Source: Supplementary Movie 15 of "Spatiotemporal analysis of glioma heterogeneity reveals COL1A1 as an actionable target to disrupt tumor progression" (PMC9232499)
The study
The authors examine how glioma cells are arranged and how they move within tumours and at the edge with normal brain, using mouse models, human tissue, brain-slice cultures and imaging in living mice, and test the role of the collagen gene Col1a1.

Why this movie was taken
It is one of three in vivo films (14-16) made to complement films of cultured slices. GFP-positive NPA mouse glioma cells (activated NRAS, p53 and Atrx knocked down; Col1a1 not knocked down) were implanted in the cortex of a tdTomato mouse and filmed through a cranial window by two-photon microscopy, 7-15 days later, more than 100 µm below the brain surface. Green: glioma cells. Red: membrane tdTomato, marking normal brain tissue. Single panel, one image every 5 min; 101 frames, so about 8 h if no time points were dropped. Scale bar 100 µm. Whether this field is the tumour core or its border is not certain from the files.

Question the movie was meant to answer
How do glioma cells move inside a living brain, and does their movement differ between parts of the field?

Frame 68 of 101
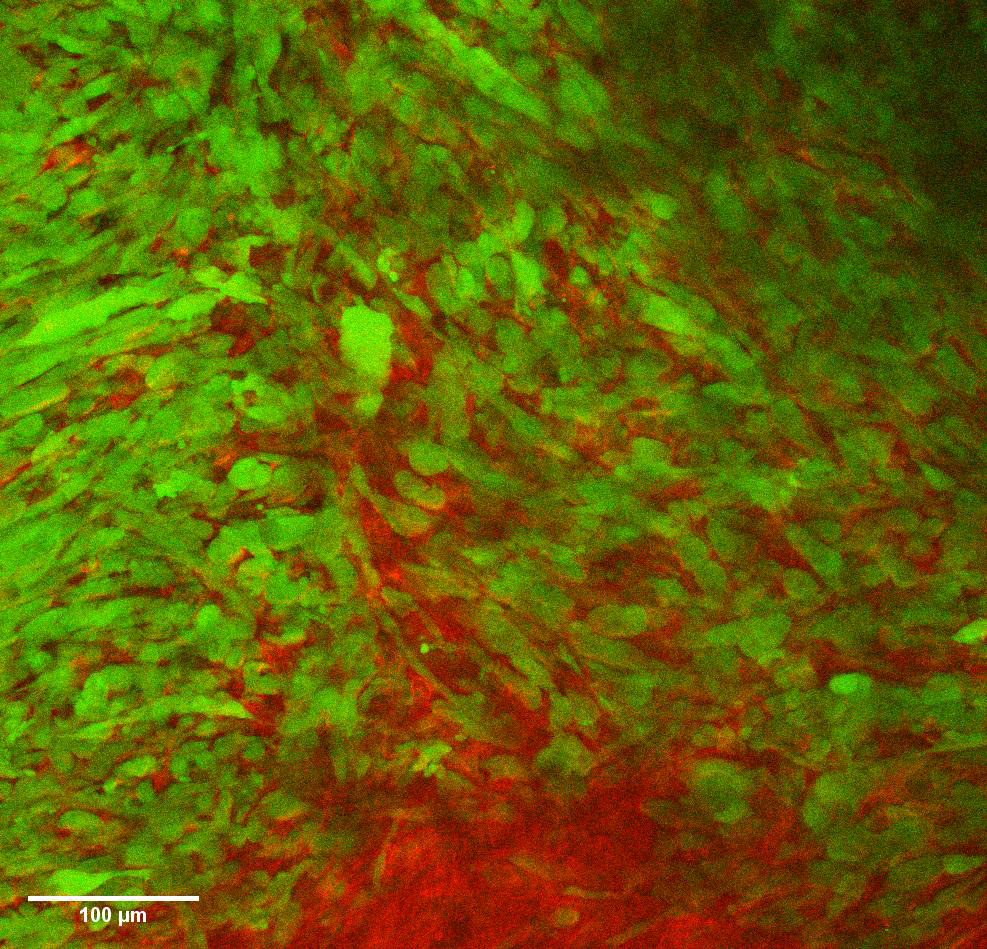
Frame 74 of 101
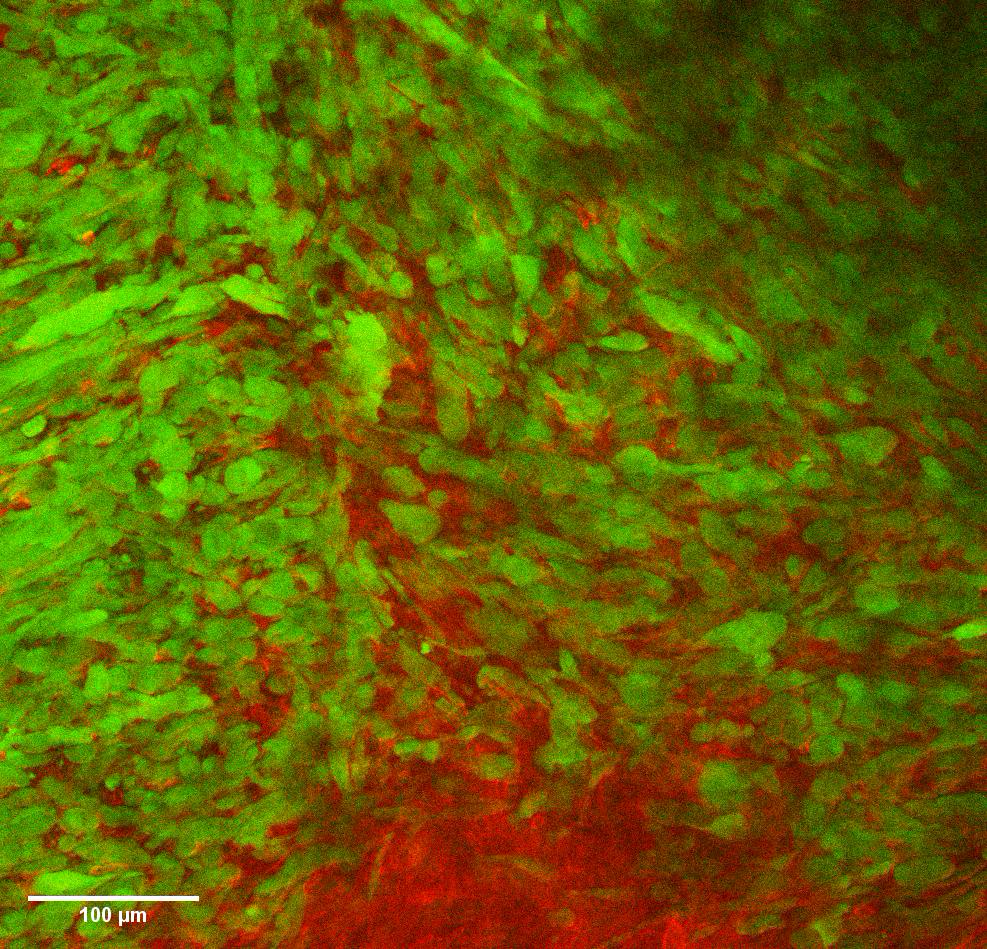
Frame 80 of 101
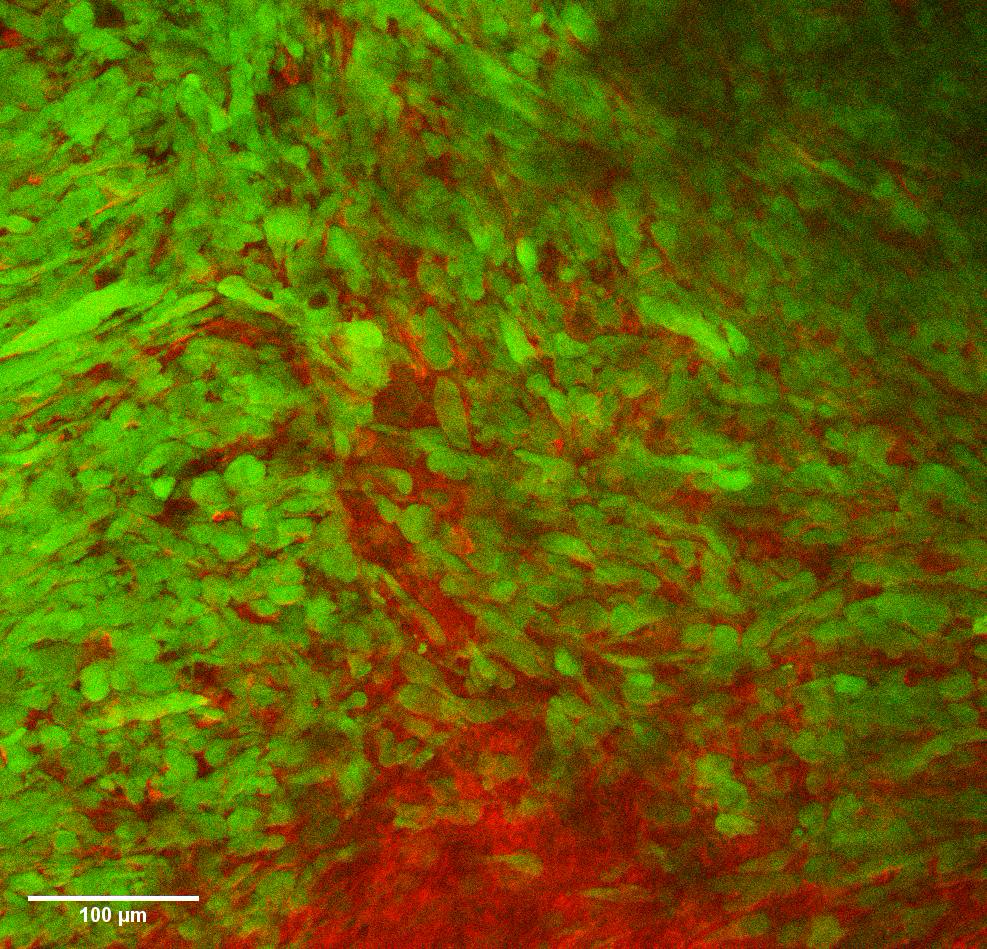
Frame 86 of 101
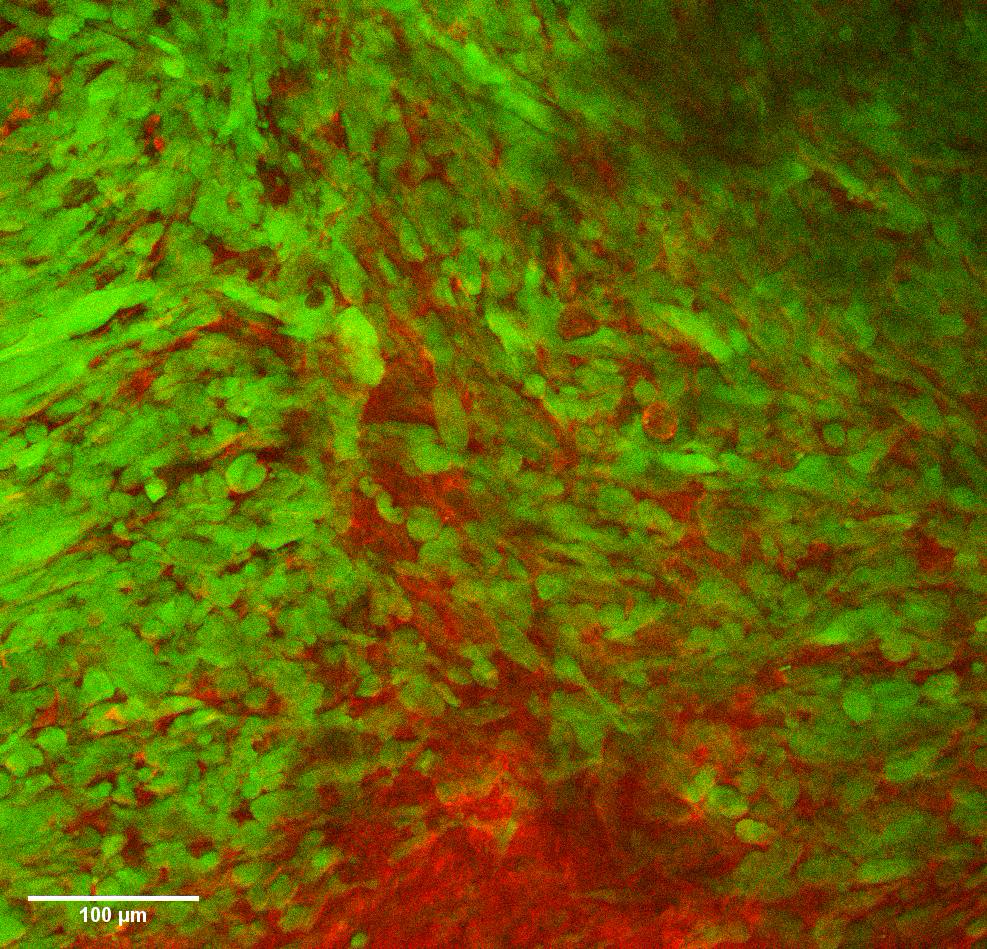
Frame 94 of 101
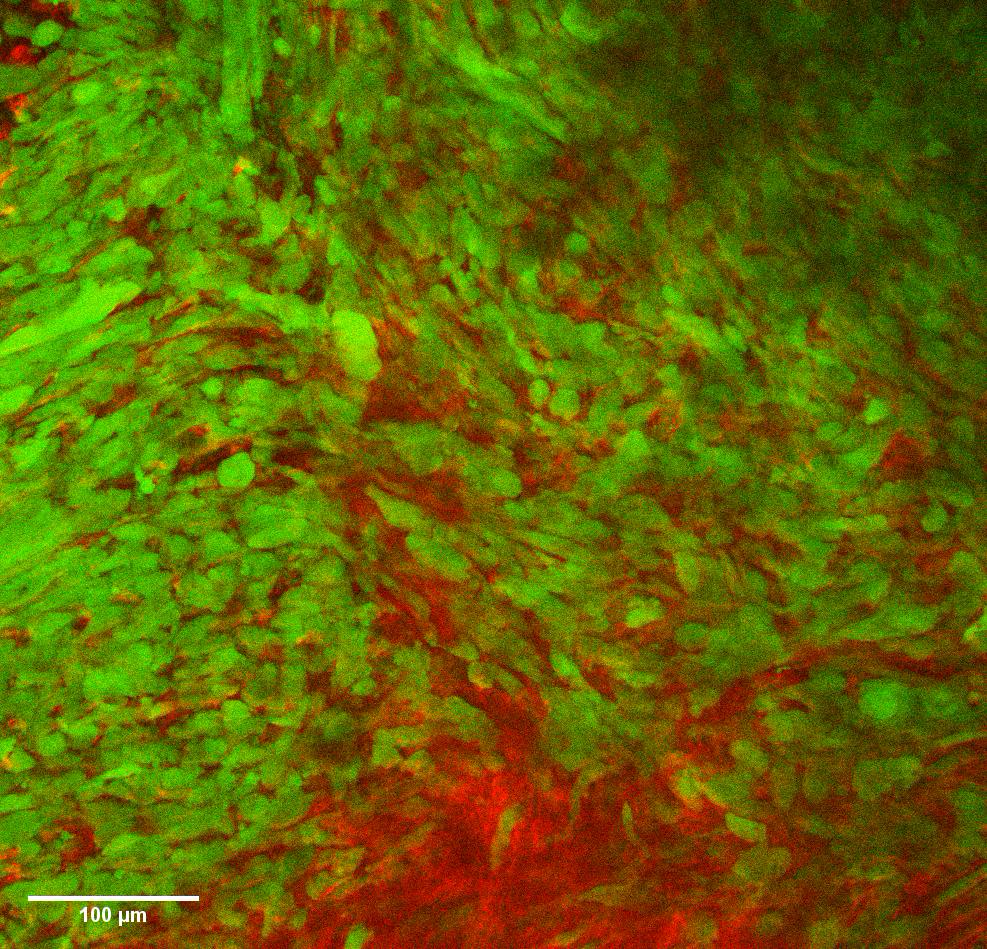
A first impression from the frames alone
Flank cell stays round for over 2 h, loses a mid-line, then respreads without dividing: possible failed mitosis. Frames: a round profile can be followed by position from about frame 68-72 to 95. It moves little while its neighbours change. An internal dark line shows in several frames, then fades, and by frames 98-101 the cell is lobed and broad with no separated daughters. The notes treat this as weakening mitosis, but the order (round, mid-line, line lost, respread as one cell) is also what mitotic slippage or failed cytokinesis would give. Knowledge: loss of p53 permits survival after failed division, and Atrx loss is linked to chromosome segregation defects. Inference: this could be a polyploidisation event in vivo. The final shape change overlaps the late depth shift (frames 95-98), so a different slice or a neighbouring cell could explain that last step.

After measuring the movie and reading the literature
A glioma cell seems to stall in division
In a living mouse brain, one tumour cell rounded up and held a bar like a row of lined-up chromosomes for about two hours, then lost the bar and changed shape, but whether it divided or failed to divide cannot be told from this single optical slice.

This rests on one cell in one movie. The tests that would settle it, a chromatin marker, depth stacks and an Atrx-competent control, cannot be run on these files.

The first reader described a cell in the left flank that rounds, carries a mid-line, loses it and respreads as one. The first half holds. The cell is elongated at frames 62-65, rounds at 66-68 and keeps its place to 96. Averages of two or three frames show a straight GFP-poor bar from 68-70 to 92-93, faint at 71-73, that turns by about 50 degrees. It is about 13 um long in a cell about 22 um wide and stops short of the edge. This behaves like a metaphase plate seen edge-on rather than a cleft between cells. The depth of the bar alone would not prove it, because random bright places give similar dips; the case rests on persistence, turning and confinement.

The bar lasts about 125 minutes. That looks long, but the only comparator, a cell round for about 25 minutes before becoming two lobes, has no visible plate and may not be a division. Other round cells stay round as long without any sign of mitosis. Light exposure or anaesthesia could also delay a real mitosis.

The second half, respreading without division, is unresolved. By eye the bar is gone at 94, although single-frame dips at 94 and 95 are no lower than in the faint window at 71-73. The cell looks smaller at 94-95, but its measured area scatters as much while it is round, so area cannot show or exclude halving. At 95 it is narrow with a bulge. From 97 it joins a lobe continuous with a process already present at 90, so the broad shape may be two touching cells. The slice may shift slightly at 94-98, the movie is one optical plane, and only eight frames follow the last sight of the bar. Slippage, failed cytokinesis and a hidden daughter all remain open.

Three other in vivo movies gave no second example among the candidates viewed. The paper uses Movie 15 for collective motion and treats mitosis in fixed sections. Polyploidy and slippage-proneness are reported in cultured glioma stem cells. What remains is one probable long metaphase in vivo, with its cause untested. H2B imaging in stacks, with and without Atrx knockdown, would decide.

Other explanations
1. Division finished out of plane or into the right-hand lobe (about 0.45, given mitosis). For: narrow, bulged cell at 95, new lobe 97-98, single plane. Against: plate edge-on at 92-93; no two-bar anaphase figure; lobe continuous with an earlier process.
2. Exit without cytokinesis, by slippage or cytokinesis failure (about 0.35, given mitosis). For: one body at 96. Against: size test has little power, only 8 frames (about 40 min) follow frame 93, no nuclear marker, compact plate.
3. Different cell or slice at 94-101 (about 0.20, given mitosis). For: correlation lowest near 94-98, neighbours change. Against: bright body continuous in place through 96.
4. Not a mitosis: interphase cell with a fold, or apposed cells (about 0.15). For: dip size within the null; other round profiles last as long without being mitoses (e.g. frames 1-63 and 33-83). Against: bar ends inside one smooth outline and turns with time.
5. Cause of any delay: light exposure, anaesthesia, Atrx or p53 knockdown. None can be tested here.

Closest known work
Nearest opened: PMC4085484 (passages): cultured glioma stem cells, 25% polyploid versus 6% in differentiated cells, proposed to be prone to slippage. Same: glioma, mitotic failure. Differs: culture, mostly fixed cells, slippage inferred under Aurora A inhibition. What would be left as new: one probable long metaphase watched in a living brain without drug.
PMC3654962 (passages): intravital H2B imaging of mitosis in colorectal tumours under docetaxel. Same: mitosis in living tumours. Differs: tumour, drug, chromatin marker.
Abstracts only: PMC12264150 (ATRX protects centromeric cohesion); PMC4265753 (ATRX depletion gives congression, segregation and cohesion defects); PMC3343085 (telomere dysfunction and cytokinesis failure). None is glioma in vivo.

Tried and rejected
Checks gave no usable result. The automated plate detector found the target (rank index 3 by summed score in a check, 13 by best four frames), but nearly all other hits viewed were chance groupings of cells, so no rate is given. Dip size alone was rejected as proof. Size loss at 94-95 was rejected as evidence for or against halving, because the same measures scatter as much during the round phase. Duration of roundness alone is not special: three tracks in a check span longer or equal times (1-63, 33-83, 3-40). A bilobed pair in Movie 17 near (470,590), frames 16-23, was tried as a dividing control, but another cell appears at 24 and its history is ambiguous.

